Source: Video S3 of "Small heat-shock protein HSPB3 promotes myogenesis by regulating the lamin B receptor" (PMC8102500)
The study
The authors raise, lower or mutate HSPB3, a chaperone found mainly in muscle, in human myoblasts and other cell lines, and examine the nucleus, gene expression and muscle differentiation.

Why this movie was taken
It is a live-imaging test of HSPB3 alongside a chromatin marker. The cells are LHCNM2, an immortalised human myoblast line, transiently co-transfected with GFP-HSPB3 (GFP-tagged normal HSPB3) and H2B-mCherry (tagged histone H2B, which marks chromatin). Two unlabelled greyscale panels show the two channels side by side; from the appearance of the signal, the right is taken to be H2B-mCherry and the left GFP-HSPB3, but the paper does not state the layout. Expression can differ between cells. Pictures were taken every 15 min for 540 min according to the legend; the file has 39 frames, slightly more than that implies, and no clock is printed. No scale bar is shown.

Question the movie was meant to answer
Where is HSPB3 in living myoblasts over time, and how does its distribution relate to that of chromatin?

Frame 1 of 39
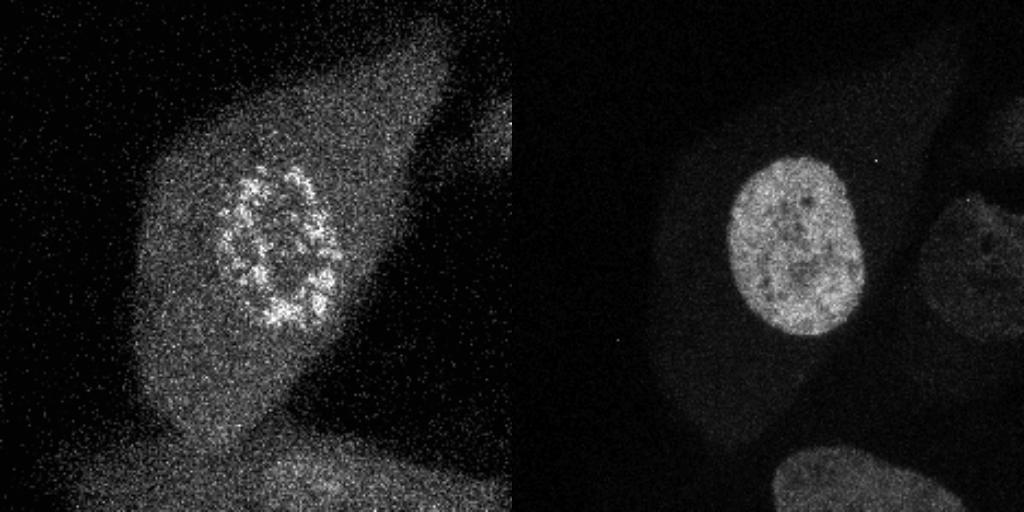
This LHCNM2 myoblast is in interphase, with its chromatin decondensed inside a smooth, oval nucleus. H2B-mCherry, built into nucleosomes, fills that nucleus with a fine mottled texture; the small gaps are probably nucleoli or other chromatin-poor spaces.

GFP-HSPB3 occupies two pools: a dim, even one through the cytoplasm, and a brighter one gathered into irregular patches that cover about a quarter of the nucleus. They form a broken ring, with others deeper inside. The ring lies inside the H2B edge, by roughly a tenth to a fifth of the nuclear width, so HSPB3 does not simply line the envelope in this plane. H2B is about a tenth denser under the patches than elsewhere at the same depth, but shows no matching clumps: the overlap with chromatin is modest. Lamina-associated material, a sloping envelope or assemblies between chromatin domains remain possible sites.

Small heat-shock proteins are ATP-independent chaperones, but HSPB3 is a weak one; in muscle it pairs with HSPB2, and in other cells it forms nuclear condensates (PMC13287201). The movie asks whether the nuclear patches persist, move or dissolve, and whether chromatin changes with them.

The myoblast below has weaker H2B. Its HSPB3 is mostly diffuse but about 30% brighter over the nucleus, with a few faint patches there. Clustering therefore differs in degree between cells, perhaps with expression level, cell state or focal plane, and overexpression or the tag could contribute.

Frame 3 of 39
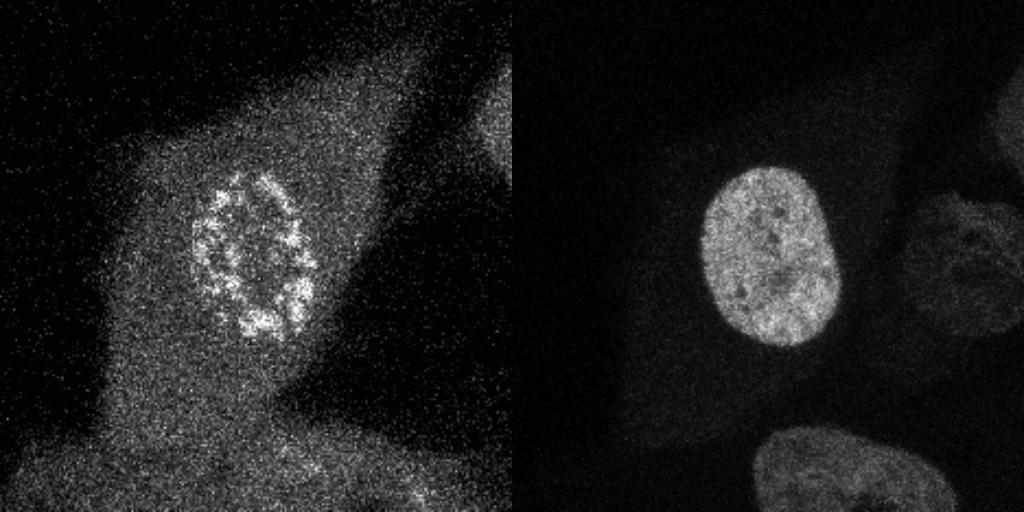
The nuclear HSPB3 assemblies hold together over roughly half an hour. The broken peripheral ring, its dense patches at the lower end and the pair at the upper end stay recognisable and travel with the nucleus, which keeps its oval shape. This suggests that they are anchored to something that moves with the nucleus, perhaps the envelope, lamina or chromatin, or are too large to diffuse freely. Individual molecules could still exchange, since a stable pattern does not mean static protein.

Meanwhile the myoblast remodels its cytoplasm: its tapered lower end broadens against the neighbour, probably through actin-driven spreading. All three nuclei shift the same way sideways, so part of that displacement may be field drift, but the main and neighbouring nuclei also approach each other, which drift cannot explain.

Chromatin stays decondensed. A few small H2B-poor holes look sharper, which a slight focus change could explain. The neighbour below keeps its faint HSPB3 patches over the upper part of its nucleus, and a second bright group comes into view at the far end as more of that nucleus enters the field. Its nucleus stays about a third brighter than its cytoplasm, so nuclear clustering occurs in both cells, more weakly in this one.

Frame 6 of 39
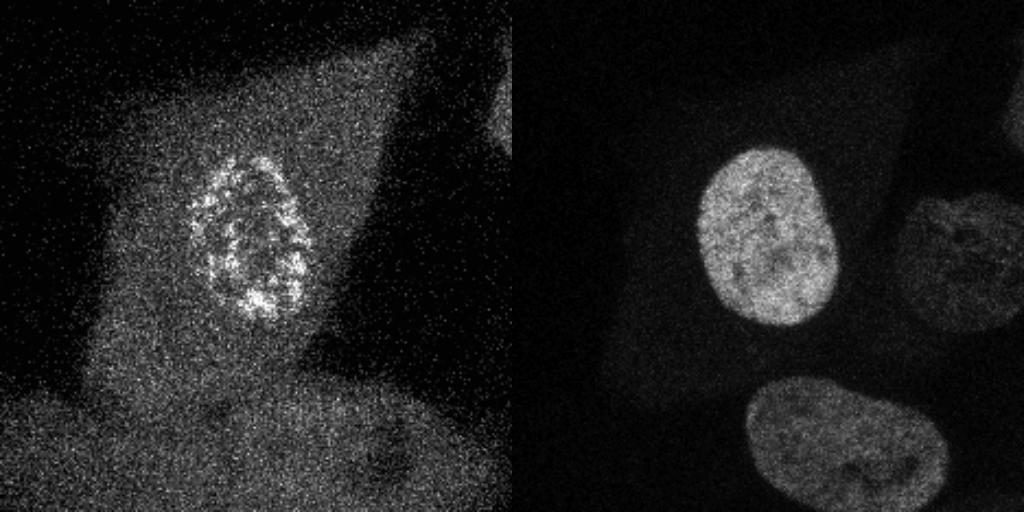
The neighbouring myoblast loses its nuclear HSPB3 patches. Two bright groups still stand out in the first 15 minutes, are barely visible by 30 and are gone by 45, while the nucleus falls from about a third to little more than a tenth brighter than the cytoplasm. HSPB3 here becomes almost wholly diffuse, probably as weak assemblies disperse, although a focal change could hide some.

The main myoblast's assemblies outlast the same interval. Its broken ring, dense lower cluster and upper patches remain recognisable as the nucleus shifts upward, so the loss next door is not a change in the whole field. H2B-mCherry still shows decondensed chromatin that overlaps the patches only slightly, and its small holes fade and return, so they do not indicate reorganisation.

The neighbour's nucleus travels more than twice as far toward this cell as the main nucleus moves, whereas the faint nucleus beside it barely moves. Field drift is therefore insufficient, and active migration, probably driven by actomyosin, contributes.

A round gap in the neighbour's HSPB3 partly overlaps an H2B-poor region, probably a nucleolus. By the end the two are offset and chromatin lies across much of the gap, so the gap is more likely a vacuole or another protein-excluding structure above or below the nucleus.

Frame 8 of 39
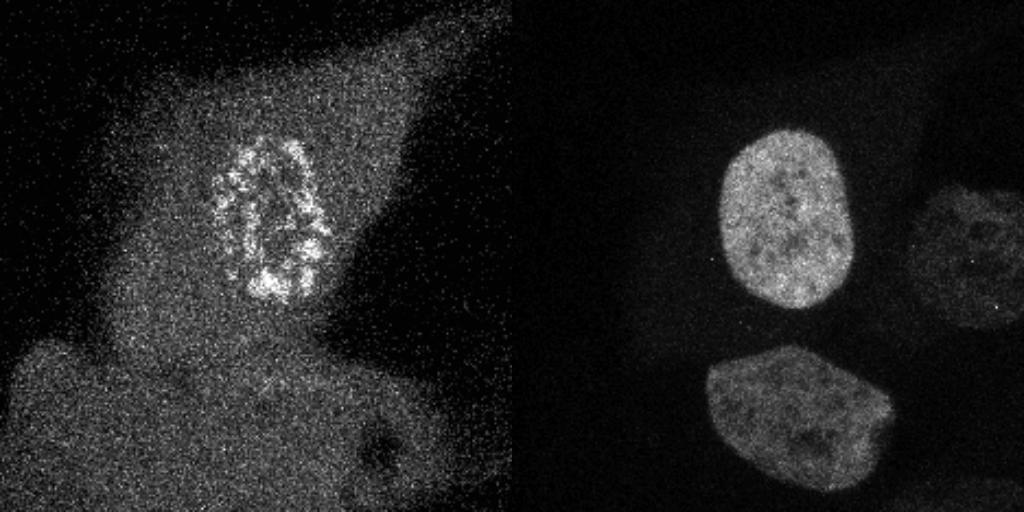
The main myoblast migrates with its HSPB3 assemblies intact. Its tapered end extends away from the cell body, probably by actin-driven protrusion, and the nucleus follows. The broken ring and dense lower cluster travel with it, while chromatin stays decondensed without matching clumps. Movement over this half hour therefore neither disperses the assemblies nor visibly reorganises chromatin.

The neighbour's nucleus is being deformed: its smooth outline becomes angular, then acquires a notch on one side as it moves the opposite way sideways. The HSPB3-poor gap stays almost in place while the nucleus shifts, and now lies at that notch, outside the chromatin. A cytoplasmic vacuole or other protein-excluding structure that had overlapped the nucleus may now indent it. Retracting cell margins suggest that cytoskeletal tension could also contribute. HSPB3 in this cell remains diffuse, so nuclear deformation has not produced visible clustering here.

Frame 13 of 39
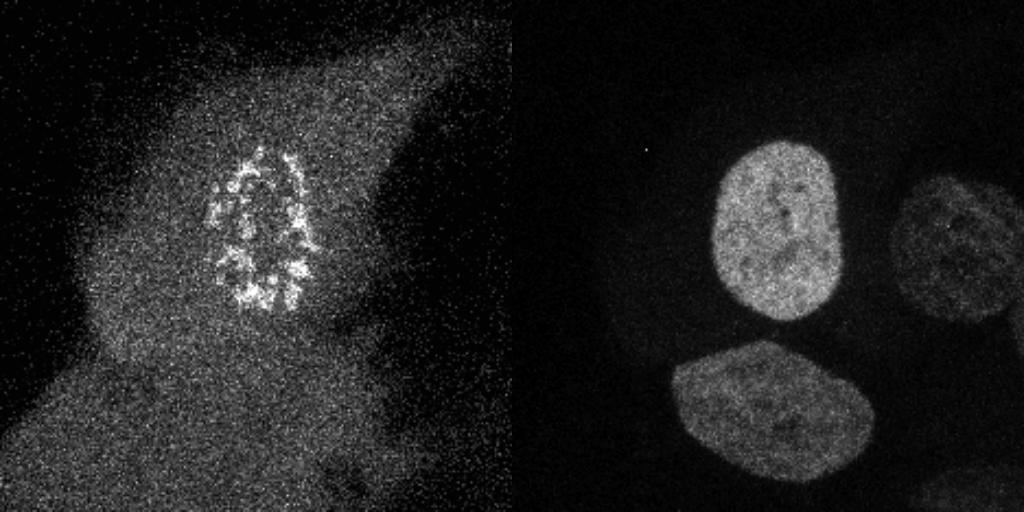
The neighbouring myoblast's nucleus springs back from its deformation. Its notch is nearly gone within about 15 minutes, and the outline rounds further, turns briefly angular again at 60 minutes, then smooths. Reversible denting like this fits an elastic nucleus under a changing local load. The HSPB3-poor structure fades as the notch fills, darkens again directly against the nuclear edge when the outline turns angular, and lies clear of that edge once it smooths. That repeated coincidence supports local pressure from this structure, though cytoskeletal tension remains possible. HSPB3 stays diffuse here throughout.

In the main myoblast, the HSPB3 ring persists, but its dense lower cluster now resolves into separate clumps and patches at the lower left stand out more. The nucleus turns by about 6 degrees and its patches turn with it, in step with the chromatin pattern, which supports anchoring to nuclear structure. Its larger H2B-poor spaces lie mostly in the patch-poor interior, which argues against HSPB3 simply filling nucleoli or chromatin gaps.

The cell body spreads sideways while its nucleus drifts back toward the neighbour, so the nuclear advance I described earlier was not sustained migration.

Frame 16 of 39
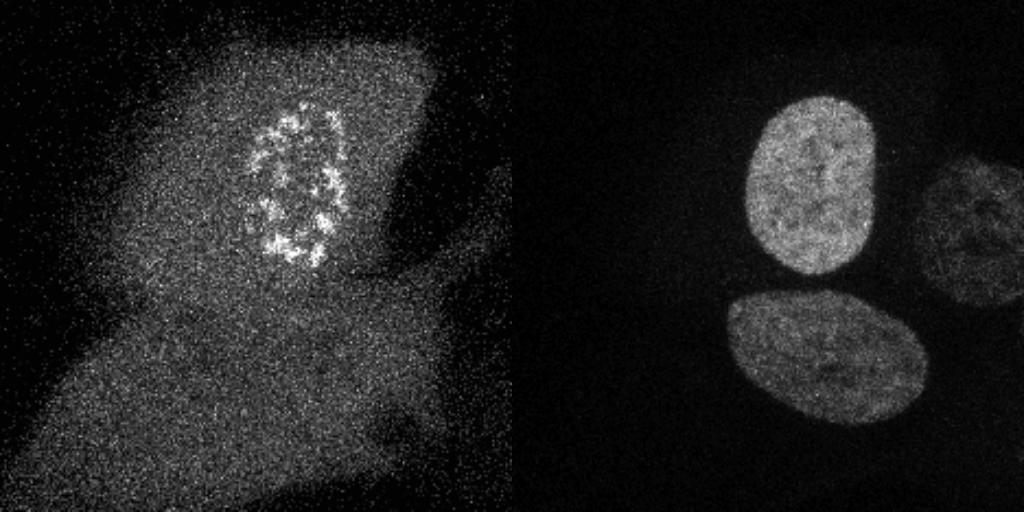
The myoblast withdraws its protrusion. The long tapered arm shortens stepwise over the first half hour, then becomes a broad, blunt front as the nucleus moves toward it. Loss of adhesion at the tip with actomyosin contraction is the probable cause, so the extension I described at frame 8 was transient probing. The neighbour gains a long, thin process within the last 15 minutes, unless it belongs to a cell outside the field. All three nuclei jump together then, suggesting a stage shift, but the neighbour's moves over twice as far as the faint one, so real cell movement contributes.

The HSPB3 ring and lower cluster survive this shape change. Patches in the interior vary, most clearly becoming sparser at the end, from slow remodelling or a changed focal depth. The H2B-poor holes keep a broadly recognisable layout, and chromatin remains decondensed, so neither retraction nor patch variation is accompanied by visible chromatin reorganisation. The neighbour's nucleus smooths further, while its HSPB3 stays diffuse.

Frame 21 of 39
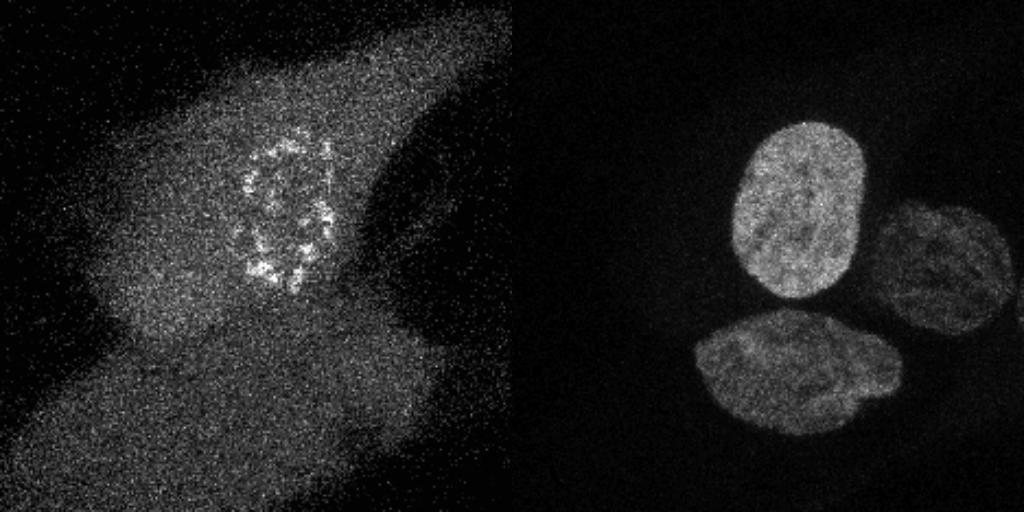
The neighbouring myoblast's nucleus is deformed again. It keeps a fairly smooth, pointed oval for about 45 minutes, then within the last half hour gains indentations that separate a small lobe from its end, with the deepest cleft on the lower side. H2B-mCherry still fills the lobe and is brighter along the cleft, as expected if the chromatin-containing nucleus is folded or squeezed locally rather than forming an empty bleb. Cytoskeletal tension is a likely cause. A protein-poor hole lies on that side and by the end appears as a bay in the cell margin just below the cleft, and the faintly labelled nucleus draws up against the opposite side, so local pressure or crowding could contribute. HSPB3 again stays diffuse.

The main myoblast rebuilds its long arm, blunts it briefly and extends it again, so the withdrawal I described earlier was one phase of repeated probing.

Its HSPB3 ring persists but is thinning: patches fall from nearly a fifth of the nuclear area to about an eighth while the cytoplasmic pool holds. The H2B edge and texture stay as sharp as before, which favours partial dispersal over defocus. The slight excess of H2B under the patches, present early on, has disappeared, so the surviving assemblies no longer follow denser chromatin.

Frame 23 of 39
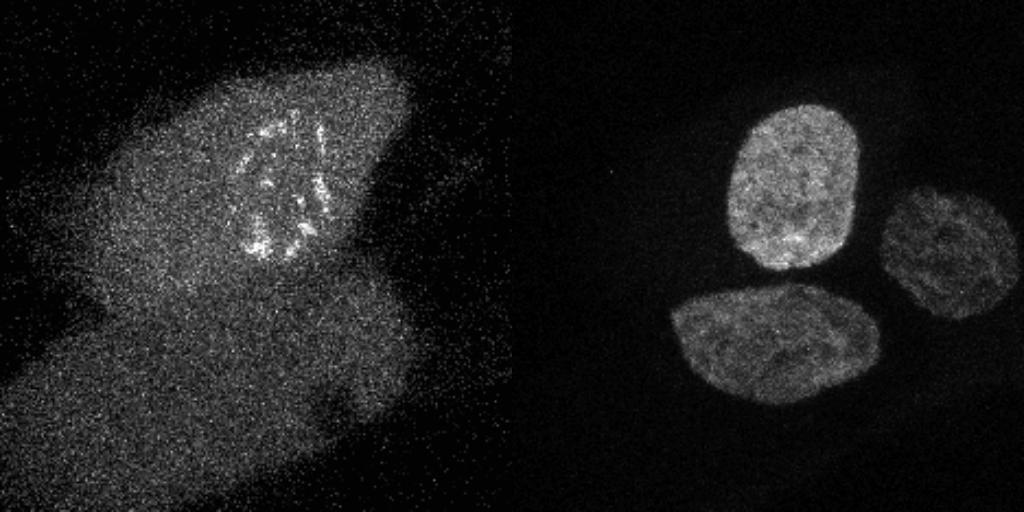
The neighbouring myoblast's nucleus largely recovers from its second deformation. The separate lobe is gone within about 15 minutes and the outline returns to an oval, with a sharper pointed end away from the former cleft. A bright crease of H2B still marks where the cleft was and is fainter after 30 minutes, so the envelope or chromatin there unfolds more slowly than the outline recovers. This fits a mostly elastic nucleus released from a temporary load; HSPB3 shows no local change. An HSPB3-poor hole remains beside the creased side, so its presence nearby is not enough to keep the nucleus indented.

The main myoblast loses its long arm in the first 15 minutes, then keeps a blunt front, probably after its adhesions release and actomyosin pulls it back. Its nucleus shortens slightly, and the lower end becomes irregular with a small patch of stronger H2B, perhaps a fold or local compaction, though focus could contribute.

Its HSPB3 assemblies hold their brightness over this half hour, so their loss pauses rather than running steadily. Those along one side look more streak-like. Much of the ring still lies slightly inside the H2B edge, so it does not simply trace the nuclear rim.

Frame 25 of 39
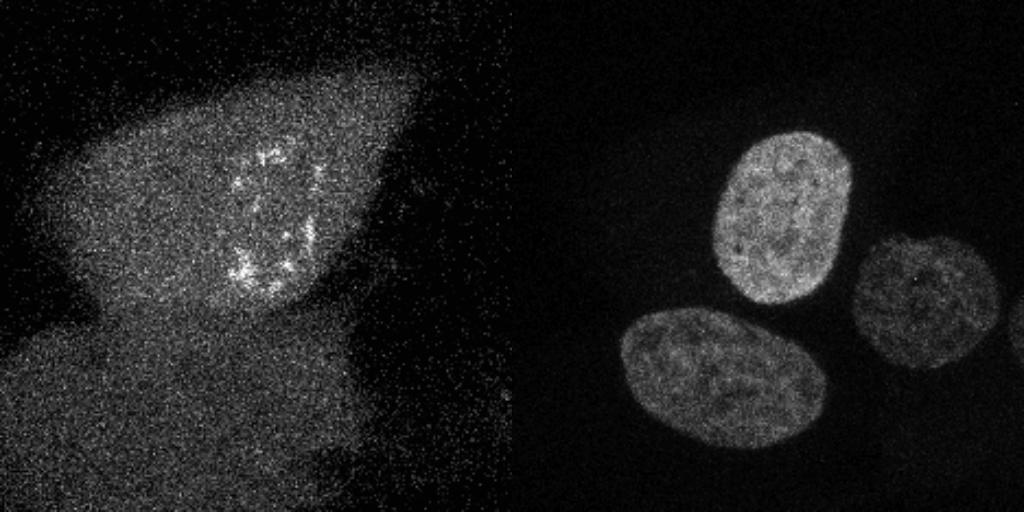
The main myoblast's nucleus regains a smooth lower end. Its small region of stronger H2B is gone within about 15 minutes and the remaining irregularity in the outline by 30, so a temporary fold or a focus effect is more likely than lasting compaction. The HSPB3 clumps at that end stay bright throughout, so they do not depend on that local rise in H2B. The broken ring also persists, with somewhat fewer patches inside it, and chromatin remains decondensed.

The neighbouring nucleus keeps its pointed end at first, then rounds into a tilted oval in the second 15 minutes. As it shifts sideways, the cell's right-hand margin withdraws by a similar amount, suggesting that the whole cell moves, probably by actomyosin contraction with release of adhesions. All nuclei also share a downward shift, part of which may be stage drift. HSPB3 there remains diffuse.

The main myoblast's blunt front draws out again into a short point, consistent with continued probing.

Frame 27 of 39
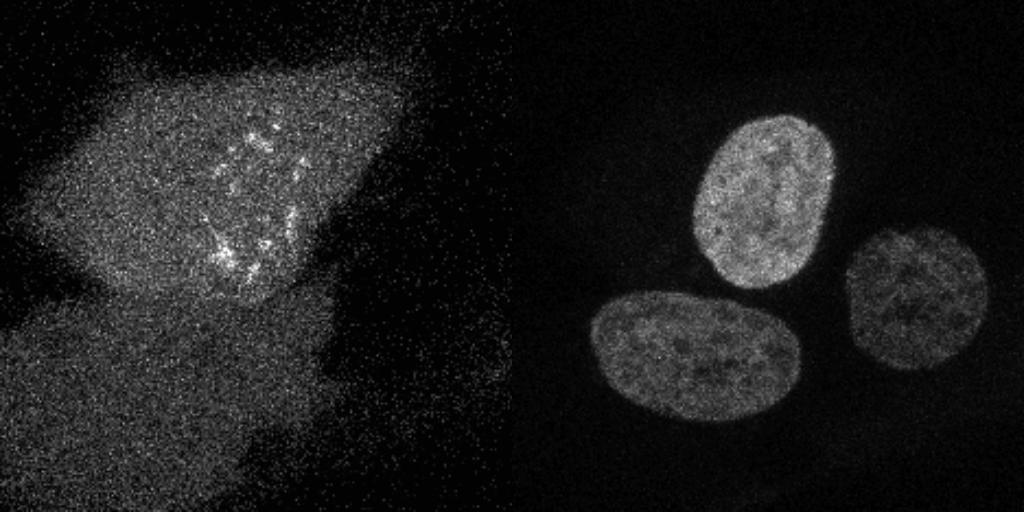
The neighbouring myoblast withdraws its right-hand margin, most strongly at its lower end. The margin retracts farther than the nucleus moves, so this is reshaping as well as displacement, probably actomyosin contraction as adhesions release. Its nucleus develops a shallow dent facing the main myoblast in the first 15 minutes, then smooths and lengthens into a more horizontal oval, another reversible response to changing load. The H2B-poor spaces then look clearer, perhaps through focus, and HSPB3 stays diffuse.

The main myoblast shifts its protrusive activity: its upper-right point blunts while the opposite, left end sharpens and extends. All three nuclei shift up and left, the faint one least, so stage drift cannot explain all of it.

Within the main nucleus, HSPB3 clustering declines again: the nucleus loses nearly a fifth of its excess over the cytoplasm, mostly as patches on the ring shrink and dim. The dense lower cluster survives and keeps its place beside a small H2B-poor hole that persists throughout. This stable spacing supports anchoring to nuclear structure and argues against substantial rotation here. Two slight notches appear in the outline, one near that cluster, without visible chromatin reorganisation; a causal link cannot be inferred.

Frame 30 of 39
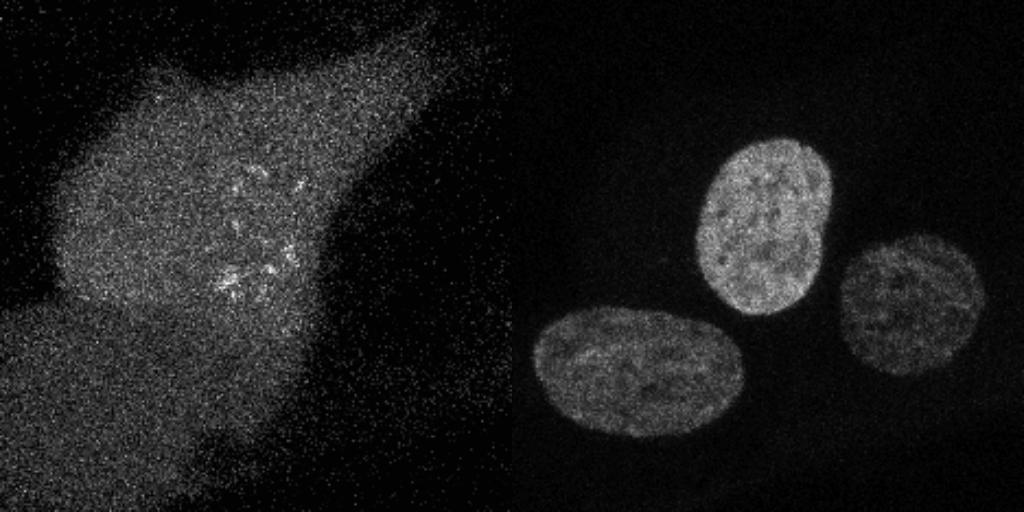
The main myoblast reverses its polarity again. It pulls in the left tip within about 15 minutes, then sends a long arm from the opposite, upper-right corner in the last 15. Detachment of one side probably frees the cell to protrude at the other, though the order alone does not prove that.

During the last half hour its nucleus acquires a broad indentation on its right side, next to the cell's concave free edge. Contractile actin along that edge could be pressing on it. The HSPB3 ring becomes sparser and dimmer, particularly in the upper half, while the dense lower cluster and its neighbouring H2B-poor hole stay together. Focus may contribute, as H2B holes look sharper; chromatin remains decondensed.

The neighbour keeps moving left, its nucleus well ahead of the other two in displacement, as its right margin withdraws. That nucleus briefly dents and smooths, then shows a faint streak of stronger H2B, perhaps an envelope fold. Its HSPB3 stays diffuse.

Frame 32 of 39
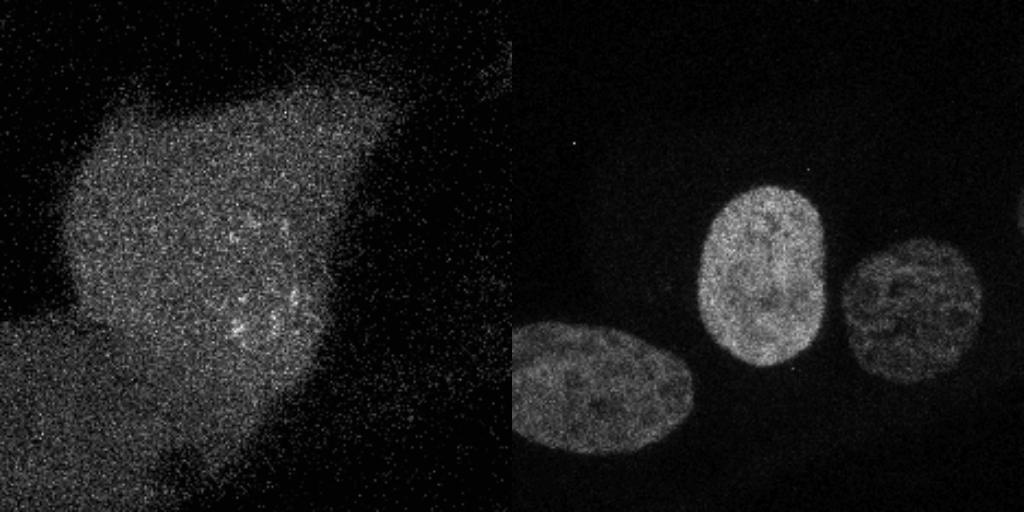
The main myoblast pulls in its upper-right arm and shifts its nucleus the other way, toward the end nearer the neighbour. The tip blunts first, then retracts clearly in the second 15 minutes. The faint nucleus barely moves, so this is real nuclear transport, probably by actomyosin contraction. The nuclear dent shrinks within the first 15 minutes and is a nearly straight side by the end, as the adjacent concave cell edge straightens. That timing supports my suggestion that tension along this edge was pressing on the nucleus.

HSPB3 patches travel with the nucleus in roughly the same arrangement, again suggesting anchoring, but the dense lower cluster is smaller and dimmer. Partial dispersal is possible, yet H2B-poor holes also blur, including the one beside that cluster, so a focal change is at least as likely. A faint H2B streak near the former dent may be a residual fold; chromatin remains decondensed.

The neighbour continues leftward, carrying its nucleus partly out of the field, with HSPB3 still diffuse.

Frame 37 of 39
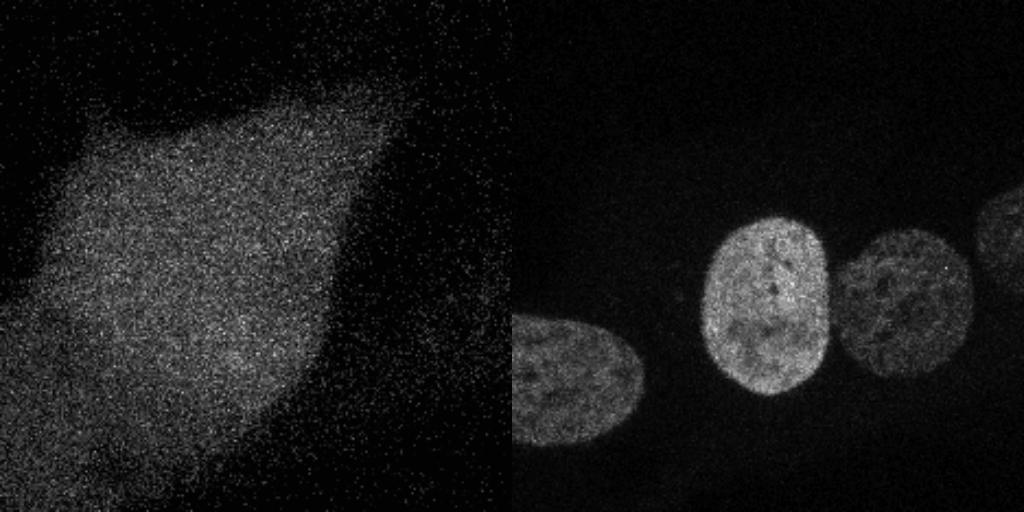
The main myoblast loses its discrete HSPB3 assemblies over about 75 minutes, completing a long decline. The patches dim first, only a few specks remain by 30 minutes, and by the end there is just a faint diffuse enrichment over the lower nucleus. The cytoplasmic pool holds its level and H2B does not fade, so bleaching or loss of all GFP-HSPB3 is an unlikely explanation. The nuclear edge and chromatin holes are as sharp as before or sharper, which argues against gross defocus. Dispersal into a soluble pool is the simplest reading, yet the diffuse nuclear and cytoplasmic signals do not rise. So little protein is left in the patches that its release would be hard to see in so large a cytoplasm; local degradation, export or a modest change of plane also fit.

Chromatin stays decondensed. A broad H2B-poor area becomes clearer in the lower nucleus, and the remaining HSPB3 is strongest over it, about 15% above the rest of the nucleus. The overlap with denser chromatin seen at the start is thus reversed, though these frames cannot separate local rearrangement from a new optical plane.

A shallow dent returns to the right side of this nucleus and then flattens as the faint nucleus draws close, so crowding as well as edge tension may shape it. The neighbour continues leaving the field, with its HSPB3 still diffuse.

